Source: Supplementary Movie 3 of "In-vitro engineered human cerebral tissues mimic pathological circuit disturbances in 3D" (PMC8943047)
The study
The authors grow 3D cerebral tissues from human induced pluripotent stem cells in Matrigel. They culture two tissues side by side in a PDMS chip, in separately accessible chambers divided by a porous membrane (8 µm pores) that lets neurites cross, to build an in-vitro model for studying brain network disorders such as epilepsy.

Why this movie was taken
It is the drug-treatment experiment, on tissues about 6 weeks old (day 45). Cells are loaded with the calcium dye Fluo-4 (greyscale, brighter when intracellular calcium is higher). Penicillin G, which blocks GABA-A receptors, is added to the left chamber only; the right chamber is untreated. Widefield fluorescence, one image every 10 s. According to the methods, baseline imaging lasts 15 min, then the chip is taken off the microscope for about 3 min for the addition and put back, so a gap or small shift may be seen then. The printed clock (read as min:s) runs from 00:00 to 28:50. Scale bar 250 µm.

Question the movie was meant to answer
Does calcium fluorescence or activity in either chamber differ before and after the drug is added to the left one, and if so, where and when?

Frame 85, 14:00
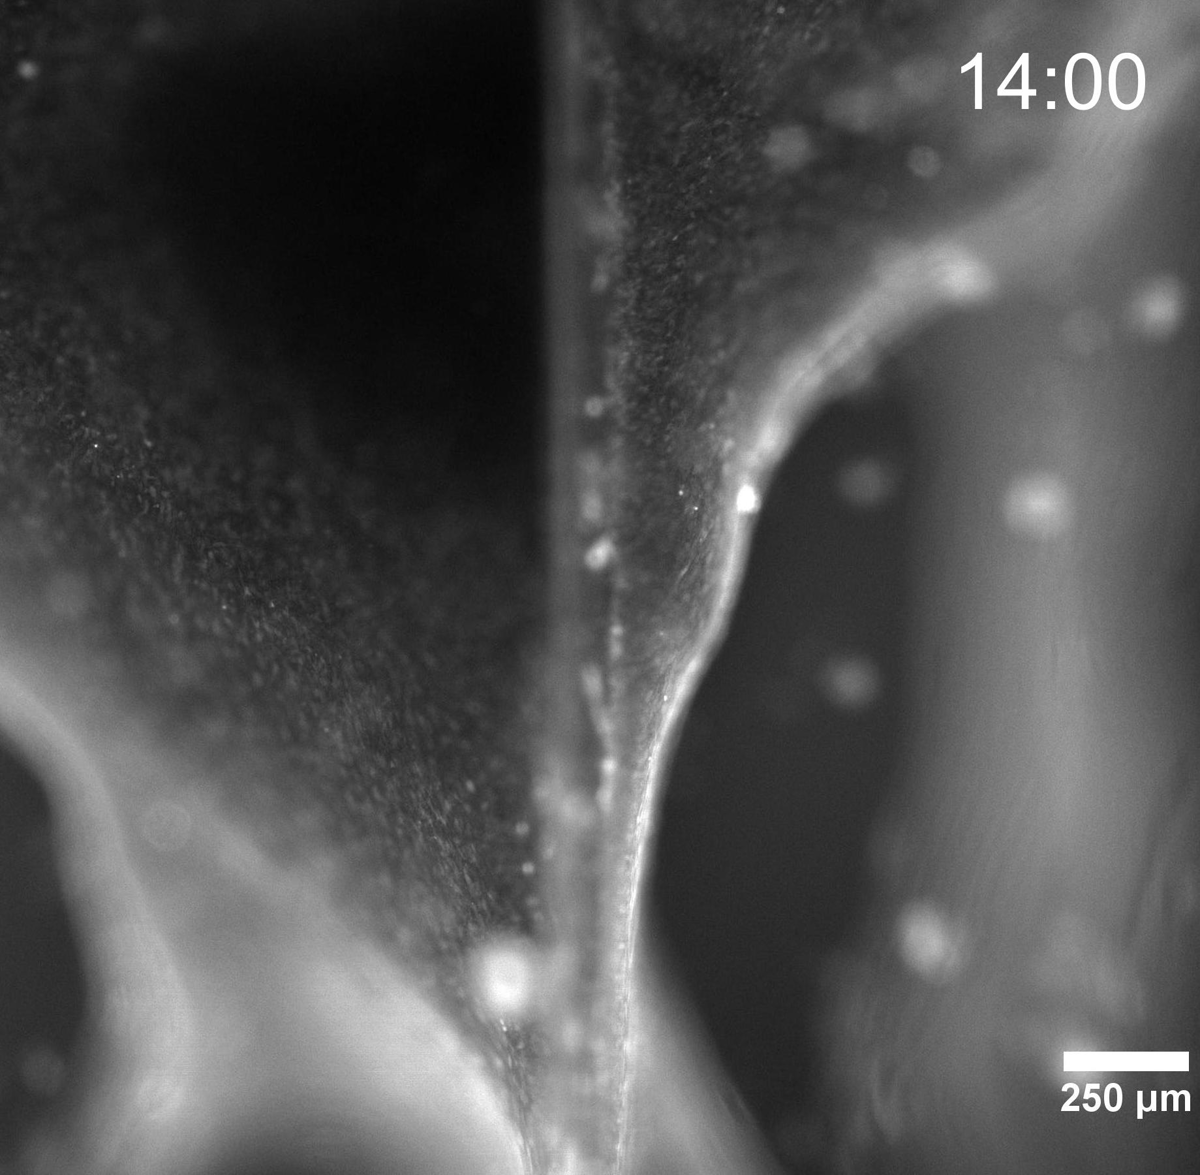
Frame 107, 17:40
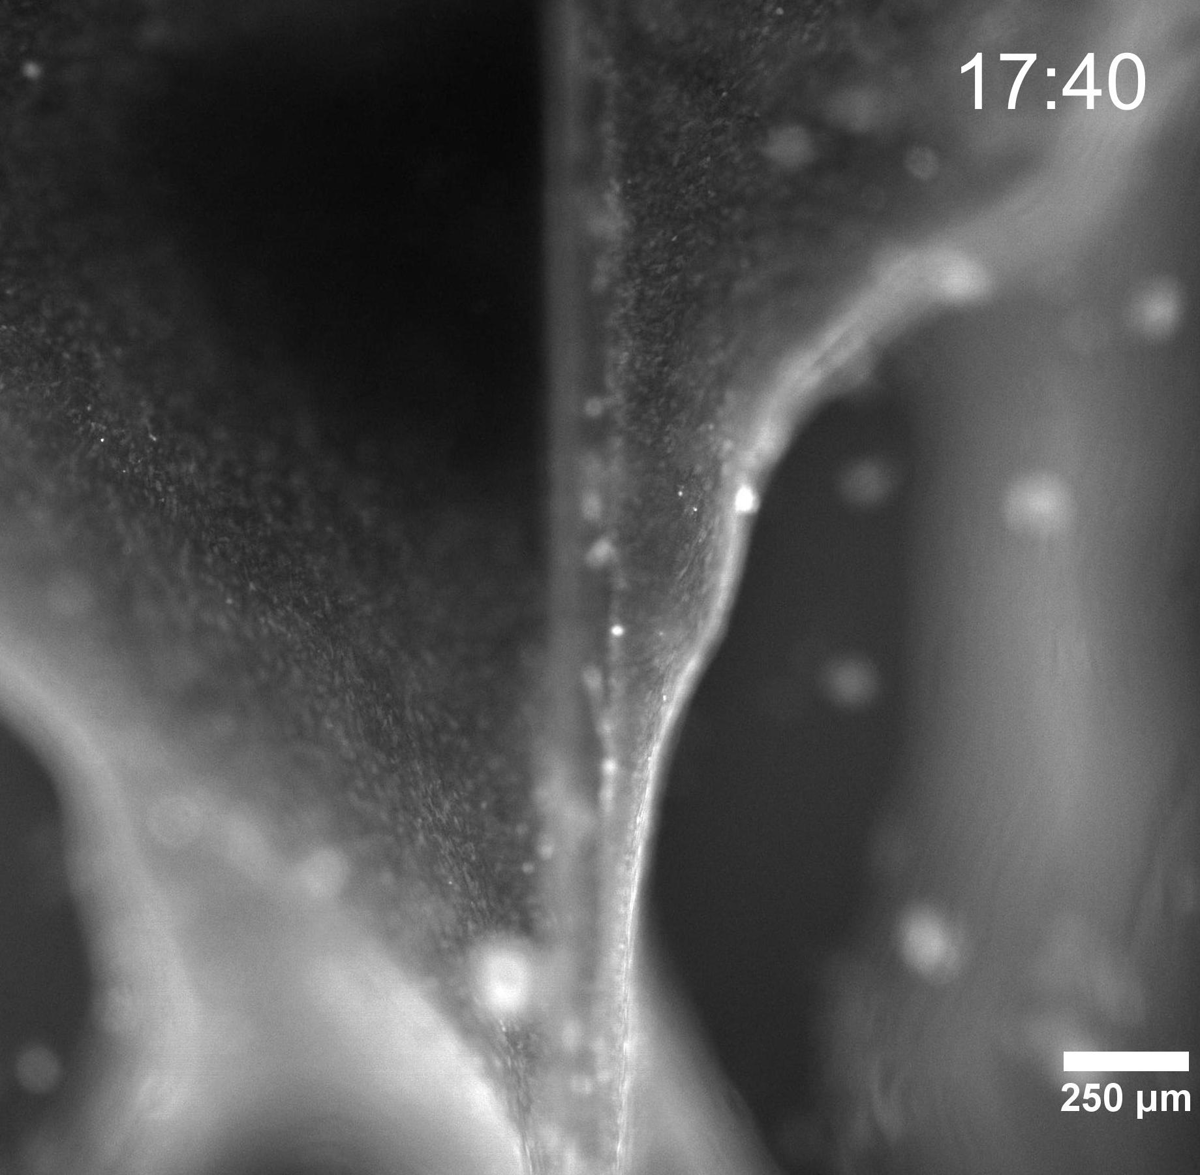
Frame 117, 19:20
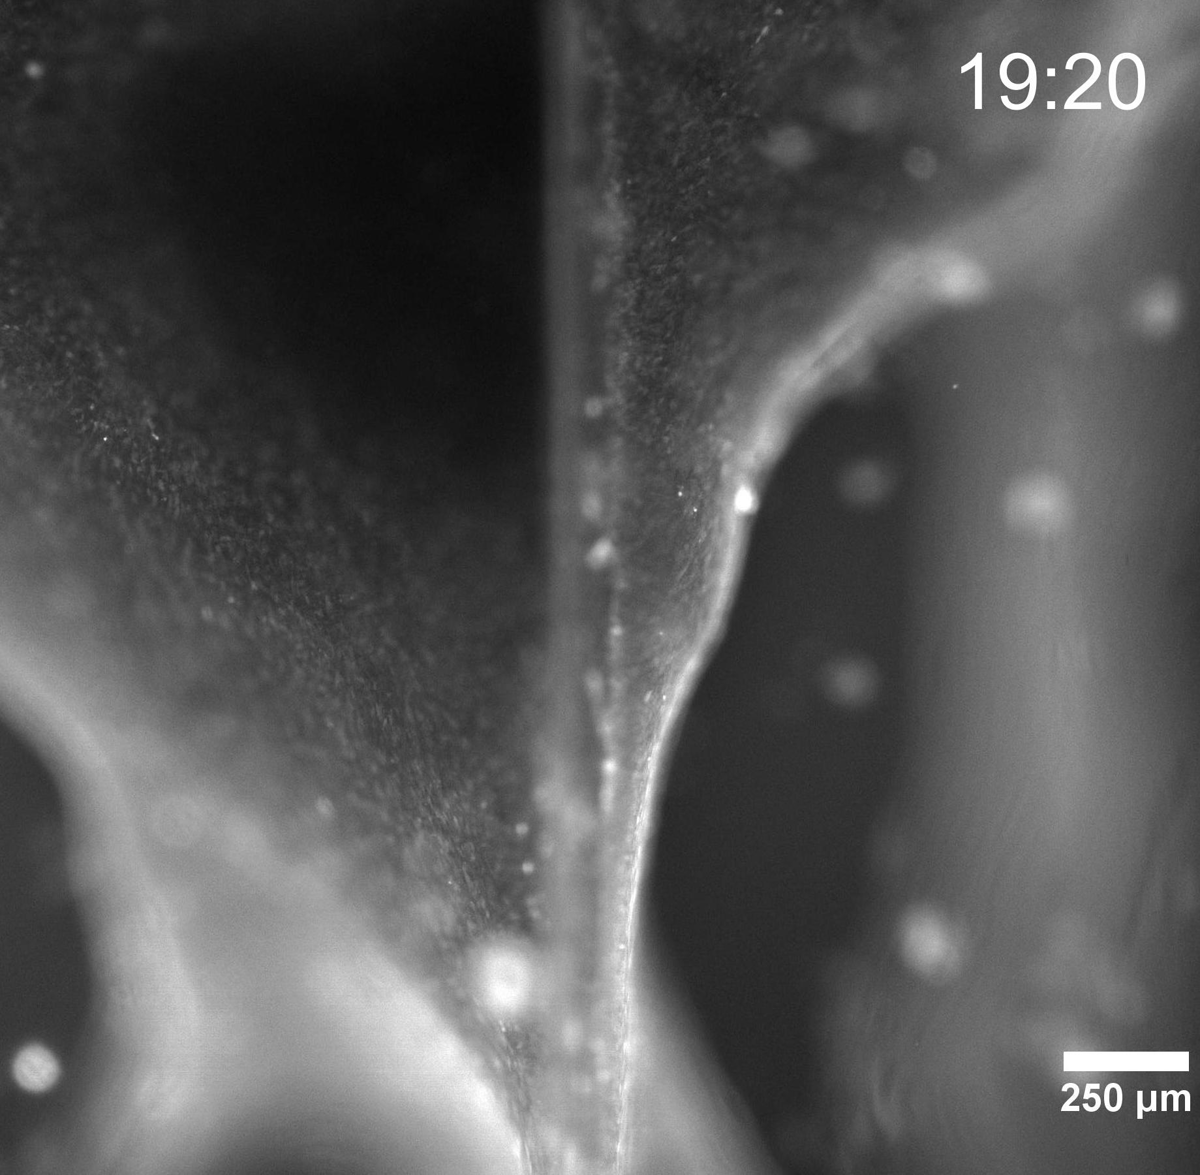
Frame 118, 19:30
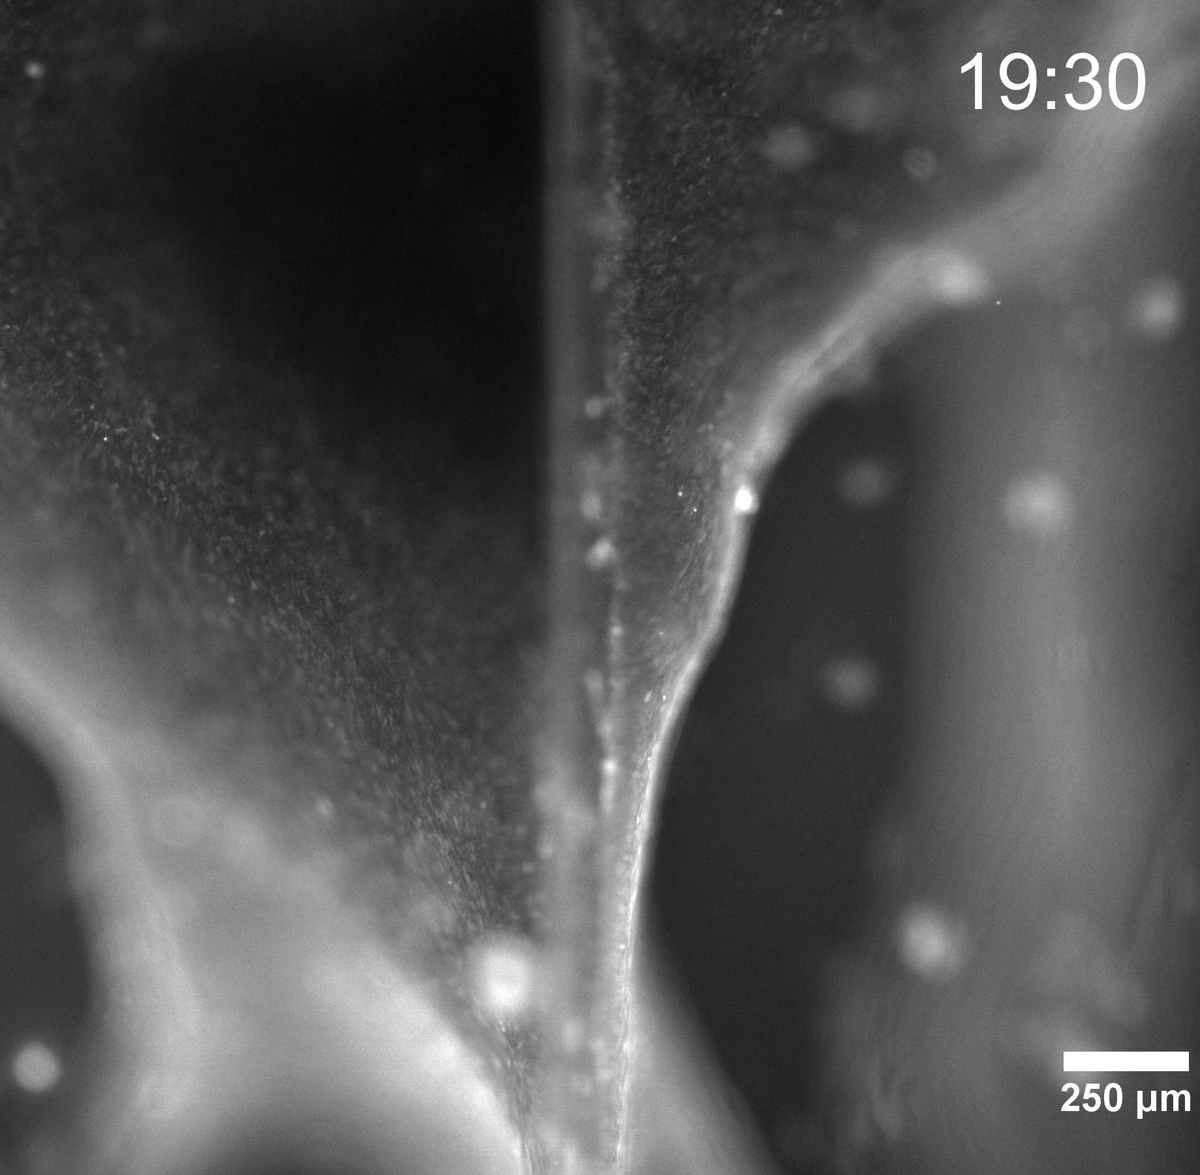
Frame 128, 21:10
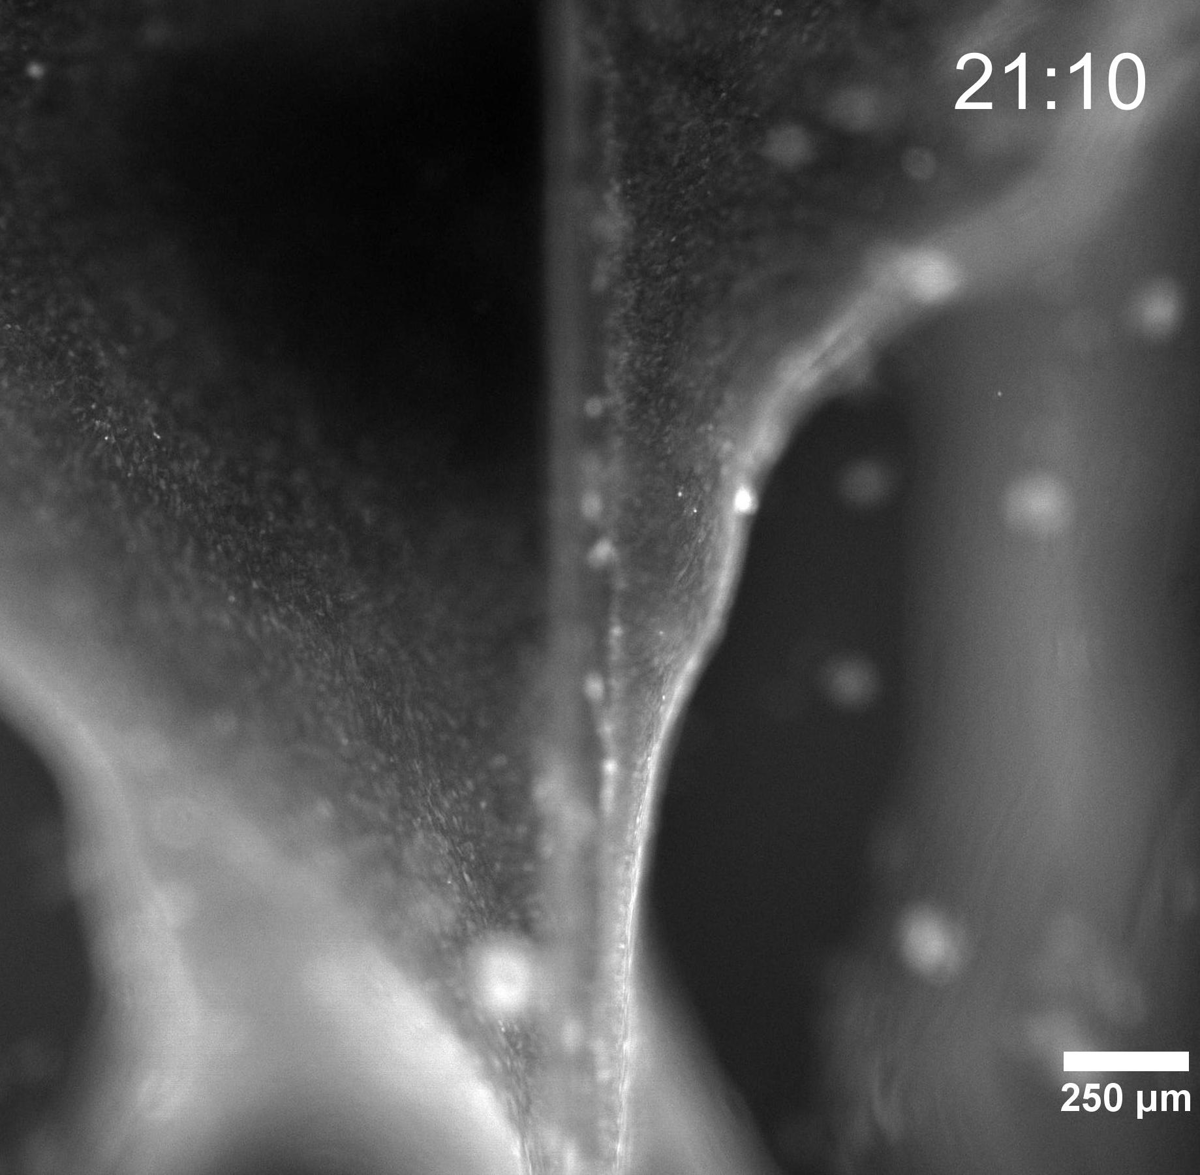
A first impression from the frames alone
A tiny cell group pulses calcium in step for over 16 minutes while the surrounding tissue is not recruited. The notes record the upper two spots rising and falling together from 12:10 to the end. A third often joins (18:10, 19:50, 21:50, 22:50, 24:00, 27:10) and usually fades first. The spots sit in a short row parallel to the membrane, spanning roughly 170 µm, and the sheets show several lit together (14:00, 17:10, 19:20, 24:20, 26:20). Fixed membership and a consistent drop-out order suggest a small coupled unit, with the lowest cell weakly coupled or least excitable. Gap junctions, a shared process or local synapses are all possible. One elongated cell seen at several points, or cells sharing one driver, is also possible. No such pulses were seen here at baseline, but focus differed then.

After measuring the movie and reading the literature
Four neighbouring spots pulse calcium together, largely alone
In the penicillin-treated brain tissue, four neighbouring spots within about 170 µm flash calcium together for over 16 minutes while none of 79 other clearly active spots join at the same moment, and their timing matches the four example cells the paper already plots.

What cannot be tested comes first: whether penicillin caused this, which cells they are, and how they are coupled. The left tissue changed focus or position when the chip was replaced, frames 47-65 are nearly a still image, and images are 10 s apart.

What is seen is a row of four spots beside the membrane, the reader's 'third' being a doublet, spanning about 170 µm. Their frame-to-frame changes correlate with the top spot at 0.95, 0.84 and 0.71, against at most 0.23 when shifted in time. All four rise in 14 of 14 chosen group events, although in some of the top spot's other pulses the lower two respond only partly. The lower two usually fade first, yet the lowest is tallest at frame 145, so 'least excitable' is too simple.

At the same frame, 0 of 79 other strong spots are locked to these events, and 0 of 1,076 when the threshold is lowered. Artificial signals added to the data were found in 92-94% of cases at 1.5 SD but only 44% at 1 SD, so weak recruitment could be missed. Two results weaken strict isolation. A faint tail, a few per cent as bright, runs from the spots towards the membrane; it may be scattered light or an out-of-focus process. A few marginal candidates peak one frame early.

In the untreated younger tissue of Movie 1 a pair and a dim four-spot set also pulse together; Movie 2 has none (1 of 2 movies). Small synchronous sets therefore occur without penicillin.

I favour a small local group of cells sharing a pulse source (about 60%). One cell or process seen at several points, or a hidden driver, remains possible.

The pulses are already in the paper. Fig. 3f marks nine joint peaks in four 'selected' treated cells, and 9 of 9 fall on this group's peaks with one offset (p=5e-5). Among 83 spots, this group's three detected spots rank first to third. Some of its joint rises carry no line, so the match is inferred, though strong. The paper does not say that the four are neighbours. Its 522-cell statistics and 45% propagation were not retested, since its trace file could not be opened.

Small synchronous groups in human organoid-derived networks are known (PMC6739638). What remains new is spatial: the example of synchrony is one cluster. Recomputing synchrony against distance from the deposited traces would check this.

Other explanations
1. One cell or one long process seen at several points (~20%). For: A-B r=0.95, C1-C2 r=0.92, spots in a row, one-sided faint tail. Against: no process joins the spots in the difference image; C amplitudes vary separately from A/B. A+B and C1+C2 could still each be one cell.
2. Separate cells obeying a hidden driver such as an out-of-focus astrocyte or ATP release (~15%). For: plateaus up to 110 s, the tail, marginal one-frame-early candidates. Against: neighbours D and E do not follow. Untested.
3. Focus, motion, brightness or display artefact (~2%). Against: local background subtraction, neighbour E unaffected, correlation confined to the spots and tail.
4. Tissue-wide penicillin discharge, the paper's reading (~3%). For: the paper reports raised activity and synchrony over many cells. Against: 0 of 79 other strong spots locked. Weaker recruitment than my test detects remains possible, and the authors' ROI traces were not available.

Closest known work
Nearest: PMC8943047 (source, opened): Fig. 3f almost certainly plots these spots; new here is only their adjacency within ~170 µm and the missing recruitment.
PMC6739638 (opened): in dissociated human cerebral-organoid networks at 16 days almost all transients were individual and 'only some small groups of cells showed synchronized activity'; bicuculline raised activity. Same: small synchronous groups. Differs: dissociated, confocal, no such quartet followed.
PMC3893197 (opened): striatal neurons and astrocytes, Ca transients up to 200 s with a fixed subset repeatedly in synchronous peaks. Same: slow pulses, fixed members. Differs: mouse slice, no penicillin.
PMC12607754 (not opened; abstract): gap-junction-dependent Ca oscillations over millimetres in LUHMES neurons.

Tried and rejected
Focus, drift or brightness artefact: rejected. Same-frame recruitment elsewhere: none, with injected-signal control. Lagged recruitment: a few marginal one-frame-early candidates, not claimed. Strict isolation ('nothing at all around it'): dropped, because of the faint tail. Lead-lag within the group: B or C2 sometimes a frame early, unresolved at 10 s. Pre-drug absence: dropped; a blurred blob at (470,850) flashed at baseline frame 41. Penicillin as cause: not testable. Literature searches 24-27, 30: no closer match.

